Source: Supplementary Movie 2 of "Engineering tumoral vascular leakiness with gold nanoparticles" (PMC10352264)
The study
The authors make gold nanoparticles of different sizes and surface roughness and test, in cultured endothelial cells and in tumour-bearing mice, whether and how they affect the barrier formed by the blood vessel wall.

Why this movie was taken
It is the gold-treated member of a pair; Supplementary Movie 1 is the untreated control. Tumour cells (probably 4T1 mouse breast carcinoma; the movie legend does not name the line) were implanted in the ear flap of a live, anaesthetised mouse. Au30R3 (30 nm, high-roughness gold particles, 10 mg/kg) was injected intravenously, and 2.5 h later about 100 nm polymer nanoparticles labelled with DiO (green), a tracer for particles carried in the blood. The gold itself is not labelled. Intravital laser scanning microscopy, single green channel, one panel. The printed clock runs from 01:10:00 to 01:59:00 (read as h:min:s, about 1 min per frame); its zero point is not stated. Scale bar 20 µm.

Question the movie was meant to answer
After Au30R3 treatment, where is the green tracer relative to the tumour vessels, and does its distribution or intensity change over time?

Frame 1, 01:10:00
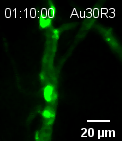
The tumour's small vessels are carrying the polymer tracer in their blood, and at this point they largely hold it in. The main vessel, about 11 µm across, gives off or receives finer branches, and DiO particles fill these lumens with a diffuse glow while the tissue between them stays nearly dark.

The wall itself is unlabelled, so its position is inferred from the edge of this glow. Endothelial cells form it, joined by VE-cadherin adherens junctions and backed by basement membrane and pericytes. In tumours generally, this lining is irregular and often leaky, and particles of about 100 nm can leave through gaps between cells or by transport through them. The experiment asks whether Au30R3, itself invisible here, alters that barrier: escape should appear as tracer spreading beyond the vessel outline.

Tracer is also concentrated in several very bright bodies in or against the main vessel, the largest roughly 8 by 13 µm, with smaller foci along its edges. That size fits a cell loaded with particles, probably an adherent leukocyte, a perivascular macrophage or an endothelial cell, but clumped particles or a local pocket of leaked tracer are also possible. One optical view cannot place them inside or outside the wall; whether they stay, move or spread will help.

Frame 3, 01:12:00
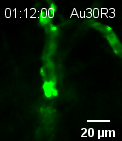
The vessels still largely hold the tracer, and the brightest particle-rich bodies are anchored rather than carried by the blood. Over the first minute they keep their places in the main vessel, which favours adherent or wall-associated cells, or stuck clumps, over freely circulating ones.

The abrupt change in the second minute is probably the living ear shifting in depth: the lower vessel blurs, fine branches fade and the neighbouring vessel sharpens together, so these changes cannot be read as lost perfusion or leakage.

At this new level, the largest body is wider and has a bright lobe toward the opposite wall, where only a faint patch showed before. It therefore probably extends through the vessel's depth, as a lobed cell or a cluster would, though fresh particle capture is possible. The second body, further along the vessel, is no longer distinct, probably because it lies out of plane. A very faint haze beside the lower vessel could be early escape, but out-of-focus light explains it equally well; leakage should persist and build up.

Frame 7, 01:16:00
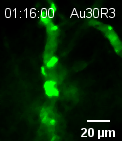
Tracer is probably beginning to leave the main vessel near the largest particle-rich body. A faint patch in the tissue beside this body persists and strengthens from 01:14 to 01:16, reaching about 15 µm beyond the vessel edge. Just upstream or downstream of it, the outline on the same side also blurs, and a weaker haze lies on the opposite side of the lower vessel. This weakens the earlier out-of-focus explanation, but fine branches are still fading in and out, so depth shift may contribute. Particles of 100 nm could plausibly spread this far through loose matrix within minutes; the route through the wall is unresolved.

A second bright body, absent at 01:14, appears at 01:15 and by 01:16 is a rod of about 11 by 5 µm lying obliquely in the vessel. It could be a particle-laden leukocyte arresting, particles accumulating at the wall, or a body moving into focus. The largest body stays anchored, without visible dispersal.

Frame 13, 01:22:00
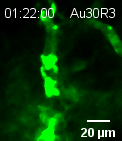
Tracer is now entering the tumour tissue broadly while fixed deposits grow in the vessels. The extravascular signal nearly doubles from 01:16 to 01:22, rising smoothly on both sides of the main and lower vessel, and the first patch brightens by about 60%. The haze outlines dark gaps, probably cells excluding particles, and beside the patch it stops at a nearly straight edge about 5 µm wide, beyond which the tissue between the two vessels stays darker. Glare would not draw such edges, and nothing else shifts with the rise, so leakage is now the best reading; the edge may be a matrix or tissue boundary.

The rod gains material from 01:17 and becomes a lobed mass about 15 µm wide that spans the vessel by 01:22. Another mass builds from about 01:18 in the lower vessel. Stepwise growth in place favours local accumulation over a single arresting leukocyte, probably through loaded cells gathering, uptake at the wall or clumping; in 4T1 tumours, PLGA particles form clusters along vessel walls within 20–30 min without gold (PMC10674452). Bright strands line both vessel edges between the two upper masses, which suggests wall-associated tracer.

The lumen glow above the masses falls by about a third from 01:18, back to its level at 01:10, possibly from changing flow, which is not measured.

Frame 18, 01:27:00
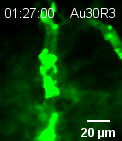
Tracer keeps spreading through the tumour tissue while the main vessel adds to its deposits in a short burst. The extravascular haze rises by about another fifth from 01:22 to 01:27, most clearly further out on the side away from the original patch, which itself gains only about 10%. Escape therefore looks broad rather than confined to that patch.

Between 01:22 and 01:23 the upper mass gains a knob extending about 5 µm along one wall, and the strand below it thickens from about 3 to 5 µm and joins it. Growth then slows, which points to discrete arrivals at the wall more than to steady uptake. The strand also makes bright contact with the largest body from 01:23 to 01:26, but this link dims at 01:27. Particle-loaded leukocytes or clumps sticking to existing deposits would fit.

At 01:27 two bodies brighten in the neighbouring vessel, one about 6 µm across and one further along it at the limit of the view, so capture may not be confined to one vessel; one frame cannot show whether they have arrested.

The lumen above recovers most of its earlier glow, so the deposits have not emptied it of tracer.

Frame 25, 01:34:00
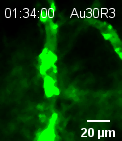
The tumour vessels hold captured tracer at fixed sites, and the tissue haze stops rising. Extravascular signal changes by only about 1% from 01:27 to 01:34, and the original patch ends where it began. The lumen above still holds tracer with fluctuating streaks, so the plateau is not explained by an emptied vessel; escape may have slowed, be balanced by clearance, or have filled the accessible matrix.

In the neighbouring vessel, both bodies seen at 01:27 stay in place. The nearer one brightens by 01:28 and lies at the wall, about 7 by 5 µm. They have therefore arrested, so capture extends beyond the main vessel; particle-loaded leukocytes sticking to endothelium or wall-bound clumps would fit.

The upper mass of the main vessel fills most of the notch beside its knob by 01:28, and its join with the strand stays about 4–6 µm wide. Its link to the largest body below remains a dimmer neck, brightening only briefly at 01:32. At 01:33 a faint fringe, a few micrometres wide, appears outside the same wall and remains at 01:34. This could be new local escape beside the deposit, but two frames cannot exclude glare.

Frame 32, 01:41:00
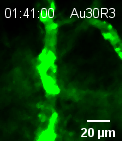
The large deposits in the main vessel become one lasting tracer-rich body along one wall. The strand on the upper mass is still separated from the largest body by a dim neck at 01:35; they join by 01:36, and the bridge thickens to about 6 µm by 01:38 and persists, unlike the brief contact at 01:23–01:26. Growth again fills the space between fixed deposits, which fits particle-loaded cells or clumps building on material already held there. The notch beside the bridge stays dark, perhaps occupied by unlabelled blood cells.

At 01:41 the outer side of the bridge bulges about 2–3 µm, with stronger haze beyond it. Tracer may be crossing or collecting outside the wall there, but glare could do the same. Elsewhere the original tissue patch dims by about a fifth and the wider haze stays level, so leaked tracer is not building up overall.

Tracer spreads across the lumen around the uppermost focus from about 01:38, and the neighbouring vessel's deposit extends slightly. Both vessels still contain tracer.

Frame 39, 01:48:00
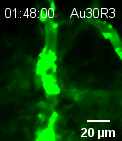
The bulge on the main vessel fills out along the wall, so tracer is probably collecting in or just outside it, without moving steadily deeper into the tissue. The haze beyond the bridge strengthens to about 01:43 and then slips back. The dense edge reaches roughly 7 µm past the line joining the vessel edges above and below by 01:43 and hardly advances after that; by 01:47–01:48 dense tracer fills the recess next to it, making a broader bulge about 12 µm long. Particles crossing a local gap and being held by matrix, pericytes or macrophages would fit, as would a swollen, particle-filled wall pocket; glare alone is less likely.

In the lumen above, dark patches and streaks rearrange every minute, which suggests unlabelled blood cells moving through tracer-bearing plasma, though flow rate is unmeasured. The spread around the uppermost focus has retreated to a body about 4 µm wide, and the neighbouring vessel's extension has also shrunk, so neither was lasting capture.

The original tissue patch brightens for a few minutes around 01:45–01:47 but is back near its earlier level at 01:48, while haze elsewhere persists without overall build-up.

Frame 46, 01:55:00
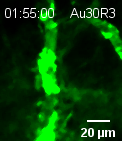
The dense bulge on the main vessel stops growing and partly breaks up, so its tracer is probably being redistributed at or just outside the wall rather than pouring into the tissue. At 01:49 the lumen above fills with bright tracer for a single frame, and in the same minute a strip beside the bridge brightens by more than half. The lumen falls back by 01:50, but the strip only dims and stays as a band about 5 µm wide. A passing particle-rich plug that fed the wall could link the two, though one coincidence does not show it. From 01:50 a narrow projection forms next to the band and by 01:55 reaches about 5 µm into the tissue, while the dense edge draws back 1–3 µm. Particles spreading along the basement membrane or a pericyte, or a loaded macrophage changing shape, would fit.

Beside the lower vessel, a thin oblique strand, barely visible before, stands out by 01:52 and persists, about 13 µm long. It could be tracer along matrix, an elongated cell or a fine capillary; other fine structures also sharpen, so a small depth shift may contribute.

Wall deposits persist in both vessels. Tissue haze beyond the bulge fades by about a quarter, and elsewhere there is no net build-up.

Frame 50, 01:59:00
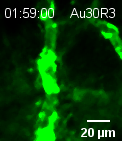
Tracer keeps collecting at vessel walls, while a little of it now separates into the tissue. The narrow projection beside the bridge brightens at its tip by 01:56, then loses its link to the wall, leaving a spot about 4 µm wide roughly 6 µm outside the deposit at 01:59. This supports local escape: a particle-loaded macrophage or pericyte process, or a clump held in matrix, would fit, though the link may only have dimmed or left focus. The neighbouring band fades too.

In the neighbouring vessel, a small focus grows by 01:57 into a body about 11 µm long on the wall opposite the first deposit, and stays. Beside the lower vessel, a fixed focus brightens and the large deposit broadens from 01:58, probably by further capture.

Tissue haze shows no general build-up, and the thin strand fades. Over the movie, tracer therefore leaves broadly into the tissue in roughly the first 17 minutes and then holds level, while capture in and along the vessels continues in smaller steps to the end. Attributing either to Au30R3 requires the untreated control.

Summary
Tumour endothelium, with its junctions, basement membrane and pericytes, controls how far blood-borne particles reach the tissue. At 01:10 the DiO-labelled particles lay mostly inside the vessels, with a few bright bodies in or against the main vessel. A probable depth shift followed by 01:12. Tracer then built up smoothly in the tissue on both sides of the vessels: the extravascular signal rose about fivefold from 01:10 to 01:27, outlining dark gaps that are probably cells, and then stayed level to 01:59.

Fixed deposits grew over the same period. A rod that appeared at 01:15 grew stepwise, briefly touched the largest body at 01:23–01:26 and joined it lastingly by 01:36. Another mass grew in the lower vessel from about 01:18, and the neighbouring vessel gained two bodies at 01:27 and another by 01:57. Particle-loaded leukocytes, endothelial uptake or clumping could explain this capture. A bulge outside the main vessel's expected outline filled out by 01:48–01:49, then partly broke up, leaving a separate spot by 01:59. The lumen above kept its tracer.

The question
Tracer is brightest in or along the vessels, increasingly in fixed deposits, with a weaker but widespread fraction outside them. Its distribution changes: compare the dark tissue at 01:10 with the haze at 01:16, 01:22 and 01:27, the plateau at 01:34, the bulge at 01:48 and the separate spot at 01:59.

Leakage is likely. The depth shift cannot explain a rise that continues for 15 minutes afterwards without further jumps, and glare cannot explain sharp haze edges and dark cell-sized gaps. Its amount is uncertain, because the wall is unlabelled and saturated deposits hide intensity changes. In the paired control (Supplementary Movie 1), tissue beside the vessels stays dark and level for the same period, and no lobed deposits build up, although it too has a depth shift, near 01:16. That contrast fits a leak promoted by Au30R3. It is one field per group, however, at about half the magnification and with a display that cuts off faint signal, so it cannot prove cause or route. In cultured endothelium, smooth 30 nm gold opens gaps by disturbing VE-cadherin, though less than 18 nm gold (PMC8564447).

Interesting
First, deposits grow in steps at fixed sites in two vessels. They could be phagocytes gathering, small thrombi trapping particles, or wall uptake. I am confident of the growth, but not of its cause or of a need for gold: in 4T1 tumours without gold, PLGA particles form clusters along vessel walls in 20–30 min, some in pericytes, and enter neutrophils and monocytes (PMC10674452). Labelling neutrophils, monocytes, platelets and endothelium during z-stack imaging would separate these.

Second, the haze plateaus at about 01:27 while lumen tracer remains. A barrier opening that closes again, entry balanced by clearance, or filled matrix spaces would fit; spontaneous broad leaks of other nanoparticles within 8–10 min are known in 4T1 tumours (PMC10674452). On one side the haze stops at a nearly straight edge that keeps its place from about 01:19, possibly a tissue boundary. My confidence in the plateau is high and in its cause low. A wall marker, depth stacks and a second tracer given later would test this.

Third, a projection from the bulge becomes an isolated spot about 6 µm outside the deposit (01:50–01:59). It may be a perivascular macrophage or pericyte carrying particles, with moderate-to-low confidence; tumour macrophages take up polymer nanoparticles in other tumours (PMC4711745). Macrophage and pericyte reporters, followed by electron microscopy, could identify it.

